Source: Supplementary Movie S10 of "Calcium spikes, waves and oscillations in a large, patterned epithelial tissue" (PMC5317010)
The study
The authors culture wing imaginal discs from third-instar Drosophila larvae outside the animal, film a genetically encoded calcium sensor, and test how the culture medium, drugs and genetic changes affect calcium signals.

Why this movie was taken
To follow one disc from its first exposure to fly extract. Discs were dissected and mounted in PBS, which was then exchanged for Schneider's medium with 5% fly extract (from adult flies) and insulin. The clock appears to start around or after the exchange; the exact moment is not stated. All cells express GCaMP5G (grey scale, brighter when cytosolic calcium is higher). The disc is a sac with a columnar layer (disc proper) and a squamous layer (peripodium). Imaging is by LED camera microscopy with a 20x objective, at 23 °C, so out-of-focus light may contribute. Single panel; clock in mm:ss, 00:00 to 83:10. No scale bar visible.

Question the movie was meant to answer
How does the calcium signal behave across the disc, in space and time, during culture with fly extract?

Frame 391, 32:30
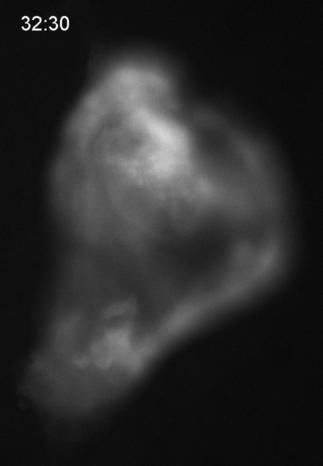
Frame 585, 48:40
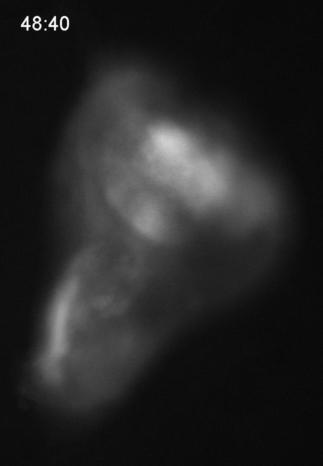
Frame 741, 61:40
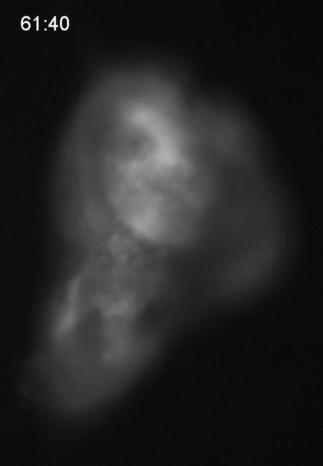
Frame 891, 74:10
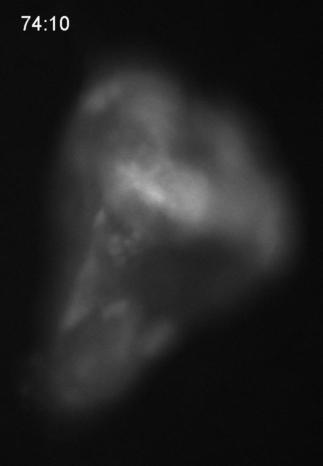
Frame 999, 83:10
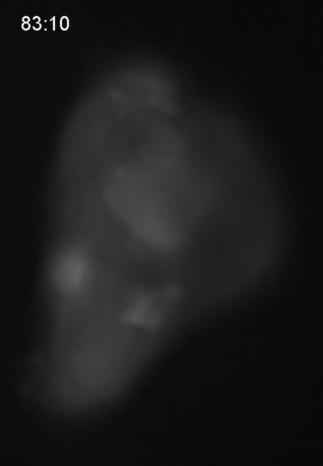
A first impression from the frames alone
Pouch waves reverse their start side while the interval hardly changes. Seen: in the kymograph, stripes up to about frame 740 mostly lean from hinge side to notch. The last three bend the other way, with the block first and both the hinge-facing cells and the margin lobe later. Block peaks stay 5.2-6.2 minutes apart through the switch. Inference: if a local pacemaker set the period, moving it would probably change the interval. A conserved interval suggests that pouch-wide recovery sets the timing and the most excitable recovered site merely starts the wave.

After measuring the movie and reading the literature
Wing-disc calcium waves switch their starting side
In one cultured fly wing disc the repeating calcium waves switched once to starting from the opposite side of the pouch, something the authors had already drawn for another disc, and the rhythm looked unchanged only at some places.

A cultured wing disc bathed in fly extract first glows broadly, then settles into repeated calcium waves in the pouch. The first reader saw late waves begin on the opposite side at an almost unchanged interval, and inferred that pouch-wide recovery, not a local pacemaker, sets the timing. No perturbation or store measurement exists here, so the cause cannot be tested.

The reversal is real. In 5 of 5 earlier waves the delay runs from hinge to notch; in 3 of 3 later waves it runs the other way. It is one switch in one disc.

The steady interval depends on where one looks. At the bright block it stays 5.3-6.3 min, and the notch barely changes. At 4 of 7 sites the switch interval is the longest of the record, 6.8-7.7 min. Between successive sources the interval lengthens from 4.4 to 6.7 min at the switch, then eases; that excess is only a few frames. A point near the new source looks steady partly because the wave now reaches it sooner.

The recovery idea is not supported. Each wave's firing order repeats the previous one in 6 of 7 pairs (rho 0.75-0.94) and fails only at the switch (0.01). The order of darkening fails there too, at three thresholds, and the old source darkened first yet fired later. Darkening is not the same as regained excitability. A conserved period would not exclude pacemakers, as similar cells have similar periods.

What happened at the switch? Activity left by wave 5 in the lower-left pouch appears to shift up the pouch edge, and wave 6 ignites beside it on the notch side. The next two waves keep the new order. That suggests a phase memory reset once by a returning tail. Against it, leftover activity lies near the next source in only 2 of 7 troughs, and blur or peripodial light could mimic the shift. My earlier idea that full quiescence triggered the switch fails: the trough before wave 6 was not the darkest.

Sources also move in Movies S1 and S7b, though S7b's last two coincide and S1 has two coexisting foci. S8 and S9 were not testable.

The paper already draws this. Fig. S1G-I' shows waves in another disc starting right, then both sides, then left, with arrows reversed. Fig. 1I maps separate clusters, and Fig. 4D plots this disc's bent stripes. Fig. 2F' follows the same disc at one point. What remains is the site-dependent interval and one possible re-entry, of modest interest.

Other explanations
1. Reader: pouch-wide recovery sets period, most excitable recovered site starts. For: block and notch intervals steady; darkening order correlates with next firing in other pairs. Against: firing order of the previous wave does as well or better in every pair except the switch, where both are near zero; the old source darkened first but fired later; dark gaps at sources vary about 2.9-4.1 min. True excitability untested. 0.15.

2. Two competing sites of similar period. For: S1 has two coexisting foci; Fig. S1G-I' shows right, both, left origins; Fig. 1I two clusters. A conserved interval does not exclude this, since like cells have like periods. Against: W1-W5 sources scatter; no separate notch rhythm measured before the switch. Overlaps the best explanation. 0.25.

3. Artefact of line, drift, focus or peripodial light. Against: 2D maps, small drift, source changes in other discs and in the authors' own maps. Blur limits source position. 0.05.

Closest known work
PMC5317010 (source, opened): nearest. Same reversal of start side drawn for another disc, plus this disc's kymograph. Left as new: site-dependent interval at the switch, and a single switch wave igniting beside the previous tail.
PMC8601605 (opened, keyword passages): initiator and standby cells in fly-extract wing-disc waves; no side switch in the passages read.
PMC4980486 (opened, keyword passages): period 13.9 +/- 3.4 min, propagation pattern generally repeated per disc; here it changed within a disc.
PMC7314552, PMC4740389 (abstracts only): pacemaker location and coupled-oscillator analogues.

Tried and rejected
Sampled-line artefact, drift, saturation, repeated frames: rejected. Darkening order as predictor of the next source: fails at the switch at three thresholds. Onset of full quiescence as the trigger, in my first draft: rejected, because the trough before W6 was not the darkest. Residual brightness as a general predictor of source: fails in 5 of 7 troughs. First S1 source estimate contaminated by hinge folds: redone within the pouch. S7b redone with a wider box because the first cropped the pouch.

